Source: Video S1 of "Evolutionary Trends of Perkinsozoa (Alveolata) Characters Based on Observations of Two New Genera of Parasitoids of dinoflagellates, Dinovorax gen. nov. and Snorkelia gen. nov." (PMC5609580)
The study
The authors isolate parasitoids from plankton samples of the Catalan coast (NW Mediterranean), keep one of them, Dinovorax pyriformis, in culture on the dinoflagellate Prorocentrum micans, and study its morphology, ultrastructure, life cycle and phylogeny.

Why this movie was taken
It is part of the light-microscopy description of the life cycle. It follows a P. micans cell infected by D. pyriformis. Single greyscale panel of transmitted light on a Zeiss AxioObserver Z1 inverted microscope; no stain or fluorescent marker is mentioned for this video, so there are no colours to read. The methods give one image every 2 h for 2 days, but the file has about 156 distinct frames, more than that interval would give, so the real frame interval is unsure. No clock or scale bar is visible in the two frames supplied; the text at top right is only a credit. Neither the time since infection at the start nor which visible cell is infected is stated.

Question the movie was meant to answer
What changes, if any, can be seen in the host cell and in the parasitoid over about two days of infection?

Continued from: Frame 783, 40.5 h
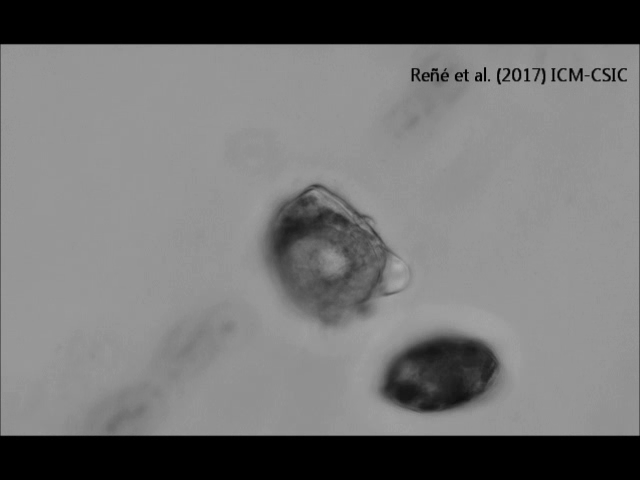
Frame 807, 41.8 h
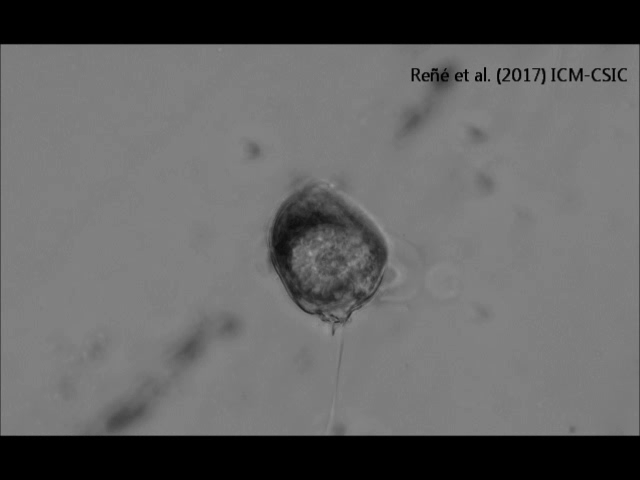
The parasitoid now has a distinct central compartment in granular cytoplasm, a likely prelude to cleavage. To 41.4 h the second plane still replays the earlier hours, with the small pale centre steady. At 41.5 h the recording returns to the first plane and takes up where it left off at 36.5 h: the same small oval body beside the host's spine and a bright particle beyond the dome are back. The rounded zone with a beaded rim seen at 41.6 h is therefore only about one time point later than the fading dark-spotted zone of 35.2 to 36.5 h, and is probably the same central compartment with its rim now clearer. By 41.8 h the rim has blurred into the granules. Its presence in two planes favours a real vacuole, nucleus or central body over an optical spot; the beading alone is not evidence of new nuclei or zoospores.

The protrusion has not collapsed: its wide outline remains faintly visible, with a small round body at its base that is probably the dome's neck seen out of focus. Small bodies near the host come and go, but none is seen leaving it.

Dark host material still covers the posterior and both flanks. A thread near the apical end changes angle between 41.6 and 41.8 h, perhaps pivoting mucus or a flagellum, while the host itself stays put.

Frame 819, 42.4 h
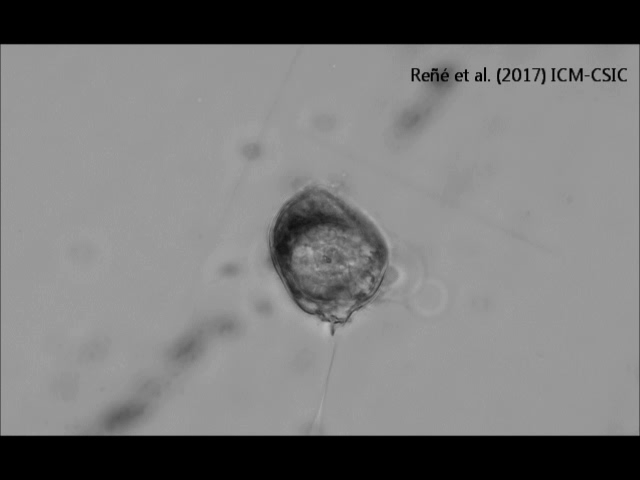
The parasitoid is organized around a persistent central body and may be starting to cleave at its edge. The beaded central zone holds through 42.1 h, and in that image the surrounding cytoplasm looks scalloped into pale lobes that point toward the centre, unlike the even granules at 41.8 h under the same lighting. By 42.4 h a small dark spot sits at the centre, with faint arcs of cytoplasm around it and a larger pale compartment toward one flank. The spot recalls the dark-spotted zone at 35.9 h, so the same central structure has probably lasted. A nucleus with a nucleolus would look like this, but so would the central body around which related parasitoids bud their zoospores [PMC8375308]. Brightness and focus change in the last step, so the layering need not be newly formed, and individual zoospores are not resolved.

The protrusion keeps its faint outline and the small rounded body at its base. A pale ring just beyond it changes position, so it is more likely a loose, defocused particle or vesicle than a fixed part of a discharge tube; its origin was not seen.

The host's dark remnant and theca are unchanged. The apical thread keeps swinging while the host stays still, and other straight threads cross the surrounding water, fitting passively moved mucus or discharged trichocysts better than a beating flagellum.

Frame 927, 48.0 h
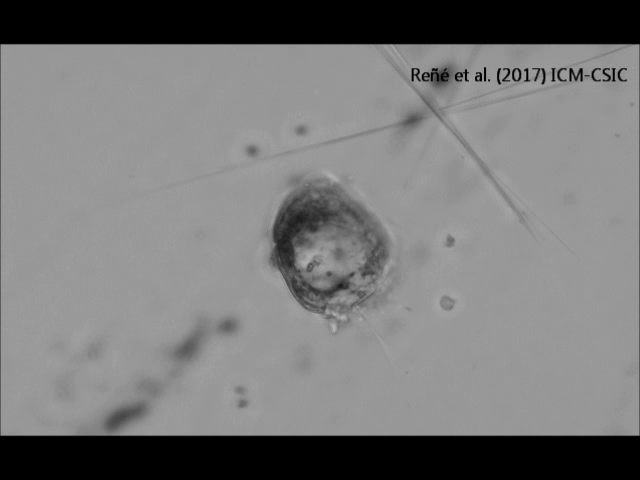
The parasitoid has almost certainly completed its cycle: it divided into zoospores and emptied out of the host. From about 42.8 h its contents form wedge-like compartments radiating from a central ring, clearest at 43.3 to 44.7 h, then pack into coarser rounded units by 46.1 to 47.0 h. These are probably zoospores budding around a central body and maturing, as in *Maranthos nigrum* [PMC8375308], though individual flagellated cells are not resolved. The full mass is present in the image held to 47.0 h and gone in the next, at 47.1 h, so emptying took no more than one time point, about 20 minutes on this clock. Exit itself was not captured.

The protrusion's wide outline lasts through 47.0 h and is lost in the step that empties the sporangium, leaving blurred material at that corner. This makes it the likely discharge tube. In the companion movie of this species, zoospores leave one by one through such a tube.

A round vesicle with a dark inclusion lies in the clear cavity at 47.1 to 47.4 h, its wall fades by 47.7 h, and only dark granules remain at 48.0 h. It is probably the residual body, the cytoplasm left over after cleavage: the companion movie shows a very similar round body with a dark inclusion left in the emptied sporangium. The host's theca and dark remnant persist, so the parasitoid did not consume everything. Nearby particles cannot be identified as zoospores.

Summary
*Dinovorax* lives inside the armoured dinoflagellate *P. micans*, drawing on its contents before producing offspring. At 0.0 h a round body, probably a trophont, already lies in the host. It widens by about a quarter between 0.8 and 3.0 h, nearly doubling in volume, and then grows slowly to a plateau from about 12.5 to 31 h. During the plateau its compartments keep rearranging around a central one that lasts to about 25 h, while the host's dark cap slowly shrinks. The host stays put as other cells come and go.

From about 31 h a pale centre opens, the parasitoid broadens against one flank, and from 32.5 h it pushes out a walled dome there. At 34.6 h the dome clears and the parasitoid rounds up around a central body. The images from 36.8 to 41.4 h replay about 32.1 to 36.7 h in a second optical plane, so they are not new events, and about 4.7 h must be taken off all later times. Radiating wedges from about 42.8 h become coarse units by 46.1 h, probably zoospores. The mass is present to 47.0 h and gone at 47.1 h, leaving a clear cavity with a vesicle, probably the residual body, beside host remains.

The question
The movie answers this largely. It shows a parasitoid that is already established (0.0 h), enlarges (by 3.0 h), pauses in size (12.5 to 31 h), forms a protrusion (32.5 h), contracts (34.6 h), becomes segmented (42.8 to 47.0 h) and leaves a cavity (47.1 h). The host's contents are displaced and partly lost, most simply by digestion, but its outer shape and some dark material persist.

Entry precedes the recording. Division is inferred from the wedges and coarse units, and release from the missing mass; neither individual zoospores nor their exit is resolved. Without the replay there are about 141 time points, which would span about two days at one every 20 minutes; the true interval is not stated. Rolls and focus changes limit rates and the moment of host death.

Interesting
The dome precedes emptying by about 10 h once the replay is removed. It is probably the discharge tube: *Dinovorax* is known to release zoospores through long tubes [PMC8375308], the companion movie shows this, and the dome's outline is lost in the step that empties the sporangium. The exit site would then be fixed before visible cleavage. Confidence is fairly high. Wall staining and imaging every few seconds around emptying could test it.

The dome first fills with granular cytoplasm and then clears just as the parasitoid rounds up, in both optical planes. The parasitoid may build the tube with its own cytoplasm, wall it, and withdraw before cleaving. Confidence is moderate. Membrane and wall dyes followed from 31 to 36 h would show whether the cytoplasm detaches from a finished wall.

Zoospores seem to form in radial order around a central body that is left behind as the residual vesicle. The dark-spotted zone at 35.9 h, the ring at 43 h and the vesicle at 47.1 h may be one structure; this continuity is a guess, with moderate confidence. DNA dyes in confocal stacks would show whether it ever holds a nucleus.

The host stays in place long before it is emptied. In *Pararosarium*, a related parasitoid, infected hosts lose their swimming ability and sink [PMC8667275], which fits, but adhesion is possible here. Tracking infected and uninfected cells on non-stick surfaces, with flagellar imaging, would separate these.

